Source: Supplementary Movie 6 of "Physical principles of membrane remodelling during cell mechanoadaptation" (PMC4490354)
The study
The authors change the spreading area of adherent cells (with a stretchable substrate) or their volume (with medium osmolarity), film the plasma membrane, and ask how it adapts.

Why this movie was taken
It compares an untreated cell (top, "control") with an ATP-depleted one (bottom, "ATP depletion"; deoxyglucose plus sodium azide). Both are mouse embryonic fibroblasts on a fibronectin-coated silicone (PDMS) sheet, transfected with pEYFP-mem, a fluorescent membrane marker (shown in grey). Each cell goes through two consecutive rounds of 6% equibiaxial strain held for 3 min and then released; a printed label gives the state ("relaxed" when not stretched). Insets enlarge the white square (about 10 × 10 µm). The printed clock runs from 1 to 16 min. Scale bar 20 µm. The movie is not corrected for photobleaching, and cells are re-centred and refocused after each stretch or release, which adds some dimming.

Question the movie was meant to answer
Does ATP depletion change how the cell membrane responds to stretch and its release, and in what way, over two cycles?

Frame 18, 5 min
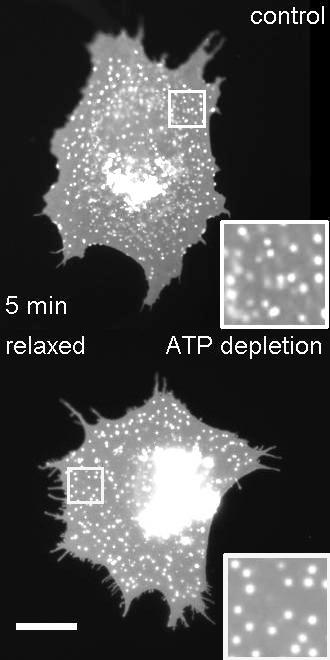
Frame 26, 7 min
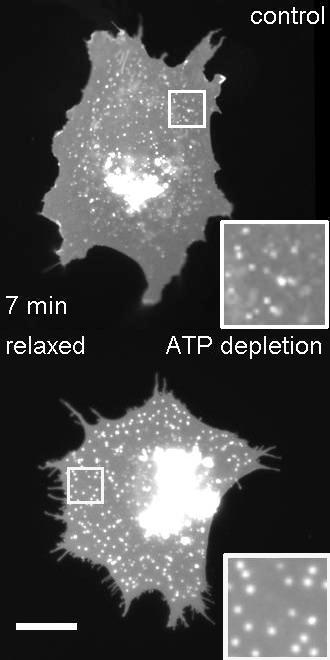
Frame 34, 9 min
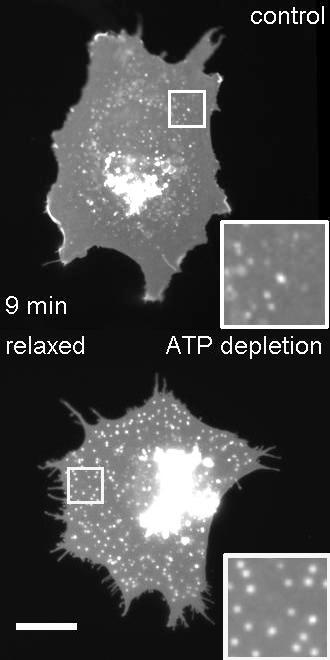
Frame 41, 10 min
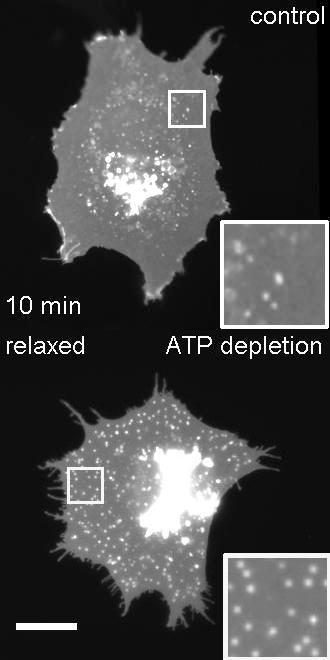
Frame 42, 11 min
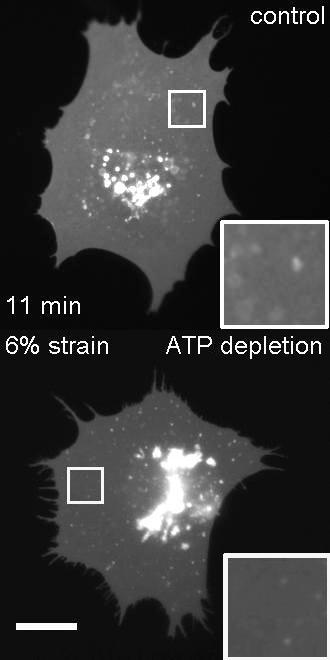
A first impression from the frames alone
Buds are locked in place within a relaxation, yet mostly change sites after one stretch and release. Frames and earlier counts: over 80% of buds keep position between the two stretches, but only about two fifths of the old sites are reused after the second release (about one in six expected by chance). Inference: if fixed cortical weak spots or invagination pits set the sites, a cell with stalled actin should refold at the same places. The partial memory suggests mixed control: some sites are fixed, perhaps by weak membrane-cortex attachment, and the others are chosen afresh by buckling or by linkers that detach and reattach passively during stretch.

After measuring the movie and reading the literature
Leftover membrane traces predict where buds reform
In one energy-starved cell, buds that appeared when a stretch was released stayed put for minutes, but after one more stretch and release only 50 of 147 old bud sites carried a bud again, mostly sites where a faint trace had survived the stretch.

First, what could not be tested. Everything about stretch rests on one ATP-depleted cell and one pair of cycles; no other movie of the paper repeats it. No label shows cortex or linkers, so the cause is untested.

The observation holds. Within each relaxed period buds hardly move: 88% and 95% are refound within 0.66 µm. After one more stretch and release, 41% of 180 first-set sites have a bud, against 12% by chance, using a registration from the cell edge alone. Removing sites that had a spot before any bud formed leaves 50 of 147. Free local shifts do not increase the excess, and edge sharpness, bud profiles and blur injection argue against moderate defocus, though abandoned sites keep a slight halo.

What decides reuse? While the cell is stretched, some old sites keep a faint trace. Reuse climbs with it: 6/37, 8/37, 13/37, 23/37. The former bud's brightness adds nothing. Even among 117 sites with no detected spot, reuse sits in the quarter with most residual signal (17/30), while the lower half (10/60) is near chance. Second-set sites that were new had no mark beforehand. So fixed weak spots are not needed to explain the memory, although a random draw among many permissive gaps in the cortex would fit the redrawn majority.

Some results go against this reading. Part of the correlation is regional. Thirteen of 30 clear residues were not reused, and these were no fainter. Not every reused residue brightened, so some may be vesicles that persisted. A residue may mark a favourable spot rather than seed the bud.

Osmotic dilations in Movie 7 agree in direction: in the ATP-depleted cell about 90% of sites keep a remnant and 70-86% dilate again, whereas its control has fewer of both. That is one cell each, with earlier vesicles not excluded.

The paper reports the locking and shows, without comment, that the Fig. 5a inset pattern differs between 5 and 9 min. It also states that existing invaginations seed further storage, with osmotic dilations forming where intact reservoirs stood (Fig. 7h,l). I missed this before; it makes the seeding idea known. What remains new is the count across two stretch cycles: most sites are redrawn, and reuse follows an almost erased residue. The first reader's linker rebinding cannot be judged. The follow-up passages I read make no such comparison. This is a modest lead for repeated cycles with varied strain and hold time.

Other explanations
1. Fixed weak spots or cortical gaps are the sole cause (about 10%). For: reservoirs lie in gaps between actin fibres and adhesions (Fig. 2d, Supplementary Fig. 4). Against: most sites change; residue-poor sites are near chance; new sites carry no earlier mark. A random draw among many gaps is not excluded and is compatible with the redraw.
2. Linkers detach and rebind passively, the reader's suggestion (about 10%): no linker label, cannot tell.
3. Matches are persisting vesicles rather than reformed buds (about 10% as main cause). Dropping pre-existing spots leaves 50/147; many reused sites brighten, not all.
4. Misregistration or uneven recoil (under 5%): a check.
5. Focus on another membrane plane (about 5%); the faint halo at abandoned sites is real but too small for moderate defocus.

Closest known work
PMC4490354 (source, opened) is the nearest: surviving invaginations seed later VLDs (Fig. 7h,l). Same: a remaining fold fixes the next site. Different: there the reservoirs are intact and the second stimulus is osmotic; left as new is the count for two stretch cycles, showing mostly redrawn sites and reuse graded by the faint residue.
PMC10569792 (eLife 2023, opened as keyword passages): same evaginations, passive folding then active resorption, ezrin recruited; no cross-cycle comparison in the passages read.
PMC5532237 (not opened; abstract): bleb sites follow cell geometry; different structure.
From memory, untested: neuronal vacuole-like dilations may recur at the same sites; searches did not return those papers.

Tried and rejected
Drawn square counted as buds, removed. Hidden local recoil. Moderate defocus; the first halo null was biased by bright neighbours and was redone. Old bud brightness as predictor: weak alone (rho 0.16), none beside residue. Pre-existing mark at future first-set sites: none (0.0047, null 0.0057). Earlier quartiles of 18-73% included pre-existing spots; replaced by 6/37 to 23/37. Earlier reading that clean sites at 28% show a fixed template: the excess sits in the top quarter (17/30), so faint residue suffices. Spots under stretch at places with no old bud: 1 of 5 became a bud, too few. Control-cell reuse too near its null. Frames 16-17 repeat frame 15 in the lower cell.

